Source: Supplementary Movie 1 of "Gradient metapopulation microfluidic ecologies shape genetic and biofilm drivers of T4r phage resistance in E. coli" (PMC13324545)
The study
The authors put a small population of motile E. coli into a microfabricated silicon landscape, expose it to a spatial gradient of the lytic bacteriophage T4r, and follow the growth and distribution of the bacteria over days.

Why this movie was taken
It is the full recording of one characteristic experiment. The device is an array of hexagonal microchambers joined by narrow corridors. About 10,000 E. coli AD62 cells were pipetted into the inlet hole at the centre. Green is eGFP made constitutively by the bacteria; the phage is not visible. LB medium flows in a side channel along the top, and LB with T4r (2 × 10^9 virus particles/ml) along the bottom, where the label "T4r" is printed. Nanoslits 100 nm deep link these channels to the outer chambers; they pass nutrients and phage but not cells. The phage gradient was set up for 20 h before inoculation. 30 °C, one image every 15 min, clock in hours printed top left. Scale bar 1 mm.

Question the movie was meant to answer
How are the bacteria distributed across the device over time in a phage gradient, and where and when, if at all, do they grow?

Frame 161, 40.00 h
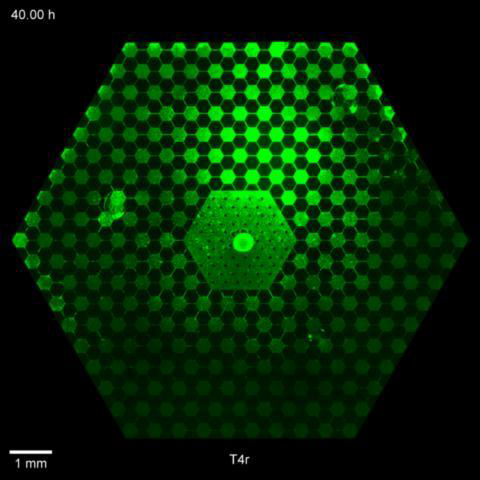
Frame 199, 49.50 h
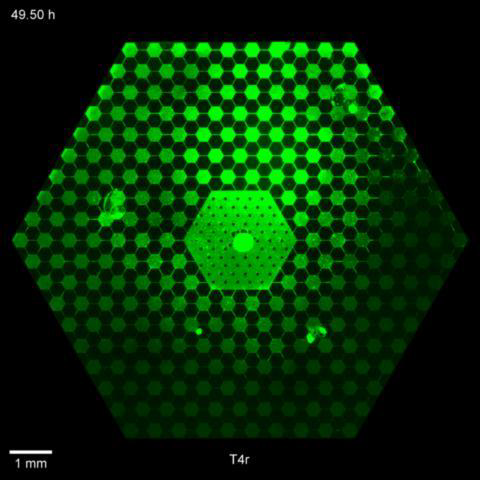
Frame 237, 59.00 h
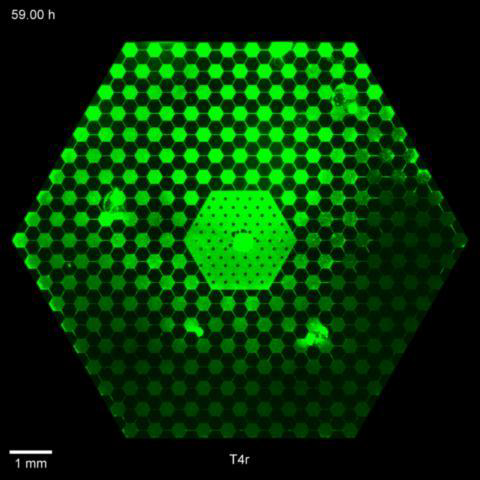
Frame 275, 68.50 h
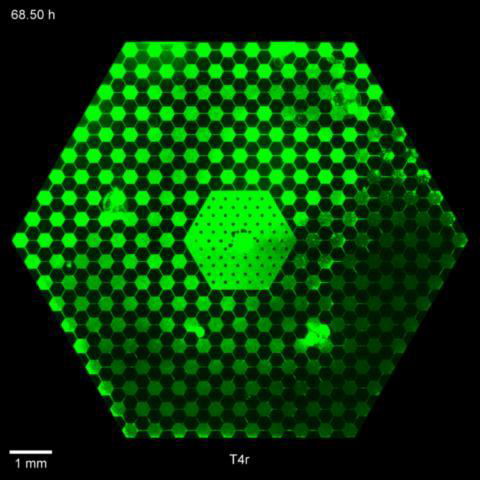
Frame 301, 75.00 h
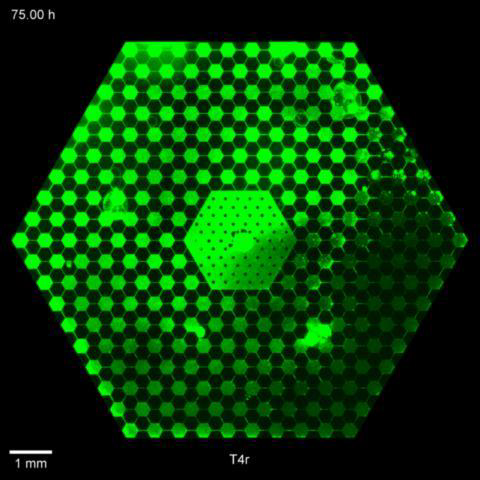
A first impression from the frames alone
A slow, nearly straight loss front cuts into an established lawn long after it had refilled phage-cleared ground. Frames: the arena is almost evenly bright by about 50-59 h. From about 62 h it dims from the right corner, and by 75 h a diagonal edge runs close to the inlet with a clearly dimmer zone behind it. The edge is oblique to the imposed LB-to-T4r axis and faces the already emptied right and lower-right region. Established: eGFP is stable, so non-growing cells should not quickly lose signal. Inference: lysis is spreading from the emptied region into cells that are still, or again, susceptible. The cause could be a phage variant overcoming resistance, reversion to sensitivity, or a sensitive lawn reached late. Cells leaving the area is the main alternative. If the lawn is resistant, this would be a second round of the contest within about three days.

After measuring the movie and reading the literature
Slow die-back eats into recovered bacterial lawn
In one recording, after bacteria that withstood a killing virus had spread through the device, a patchy front of fluorescence loss moved in from one side and, from about 62 h, dimmed almost half of the dense central lawn; the virus bursting cells that are not fully resistant is the likeliest cause, but this was not tested.

What could not be tested comes first. The movie shows bacterial fluorescence, not phage or death; there is no phage-free run to 75 h, and the only other long movie is the same experiment. Cause is therefore open, and everything below is n = 1 recording.

The loss itself is real. The lower-right half of the arena peaks at 61-64 h and dims while the left half still brightens; the area more than 10% below peak grows from 31 to 2399 pixels. There is no drift or repeated frame, and the seams lie elsewhere, though no independent lamp control exists inside the arena. The edge is oblique and roughly straight only in the last hours.

The arena is the last stage of a wider one-sided pattern. Of 59 inner chambers on the lower/right side, 30 lose over 20%, later toward the arena (rho -0.86), and 28 of those 30 have a neighbour that fell earlier. In the mirror comparison, 23 of 39 right chambers fall against 1 of 42 on the left. Checks narrowed this. The rim falls earlier in a different order and regrows in 13 of 14 chambers, so it is not shown to be the origin. Onsets form two clusters, 37-55 h and 63-72 h, with weak order inside each, so two pulses are as good a description as one front. Twenty-nine inner chambers never fell by 20%.

Lysis of a mixed or partly resistant lawn is my best guess, at about one in two. The authors also say the dark areas are 'probably' lysed cells. Three findings speak against the simple version: the isolates they tested grow well with T4r (Fig. 4), the phage supply is left-right symmetric (Fig. 1), and modelled phage was already in the arena. The first leaves room for a phage variant, about 0.23, but loss already under way a day before the arena was hit does not need one. Emigration stays possible: 10 of 28 chambers brightened faster just before falling. General ageing of dense lawn also occurs: a shallow arc in the top half loses 10-22% at the same time.

The source shows the end state in Figs 2a, 3a and 3c but not the advance. The nearest opened work, T7 on swim plates (PMC9797572), already maps repeated growth and lysis and proves adaptation. What remains new is the timing and shape of one such loss in this device. 'A second round of the contest' is unproven.

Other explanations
1. Phage variant attacking the resistant lawn, about 0.23. For: late loss in ground colonised by the insensitive population; the isolates resist unchanged T4r; a second onset cluster at 63-72 h; precedent with T7 (PMC9797572). Against: loss already under way at 37-55 h, so no new event is required; no phage sequence or cross-infection.
2. Cells swimming away, about 0.18. For: motile strain; in 10 of 28 inner chambers growth was faster in the last 4 h before the fall than in the 4 h before that (2 of 28 more than 1.5-fold), so a leading swell is not absent everywhere; resistant cells make travelling bands (Fig. 5), and 10 of 320 Movie 3 chambers dip >20% (weak). Against: 18 of 28 slow before falling; 0.11 mm/h is slow for chemotaxis. Saturation blocks a mass balance.
3. Starvation or ageing of dense lawn, about 0.09. For: a separate shallow arc in the top half loses about 10-22% at 63-72 h, overlapping in time with the arena loss. Against: shallower, elsewhere.
4. Illumination, focus, stitching or film lift, about 0.03. Against: no drift, seams elsewhere, left and right behave oppositely in the same frames. There is no independent lamp control inside the arena.

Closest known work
Nearest: PMC9797572 (opened, passages). Motile E. coli with T7 on swim plates, 7 days, four replicates; growth-lysis cycles and loss from peak mapped; phage and host adaptation shown by cross-infection and sequencing. Same: late loss on colonised ground. Differs: T7, agar, cause proven. What is left as new is only the timing and geometry of one such loss in a T4r chamber array, n = 1.
PMC13324545 (source, opened): same data; dark areas read as probable lysis, no dynamics.
PMC7108739 (opened, passages): straight-edged lysis sectors that freeze; ours still moves at 75 h.
PMC13685945 (opened, passages): lysis carried with migrating bacteria at about 5 mm/h, an order of magnitude faster than plaque expansion, plus erosion of the static lawn behind, for T7 and T4. Our 0.11 mm/h resembles the slow erosion.
PMC3176204, PMC7311319: seen in search results only, not opened.

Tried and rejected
Rejected as artefacts: drift, duplicate frames, seam at the edge. Withdrawn: one continuous front from rim to arena (rim order runs the opposite way in x; 13 of 14 rim chambers regrow); 'no leading swell' (10 of 28 chambers speed up before falling); the diffusion-speed argument (model phage already present); the plane fit mixing rim and inner chambers, 44 chambers, 0.10 mm/h. Not used: arena-only plane fit, 15 px/h with 2.7 h residual; a check points that fell on silicon or walls. Movie 3 is too short to be a control. The claim that three chambers 'held' on the path understated the survivors: 29 of 59 inner chambers stayed under 20% loss.

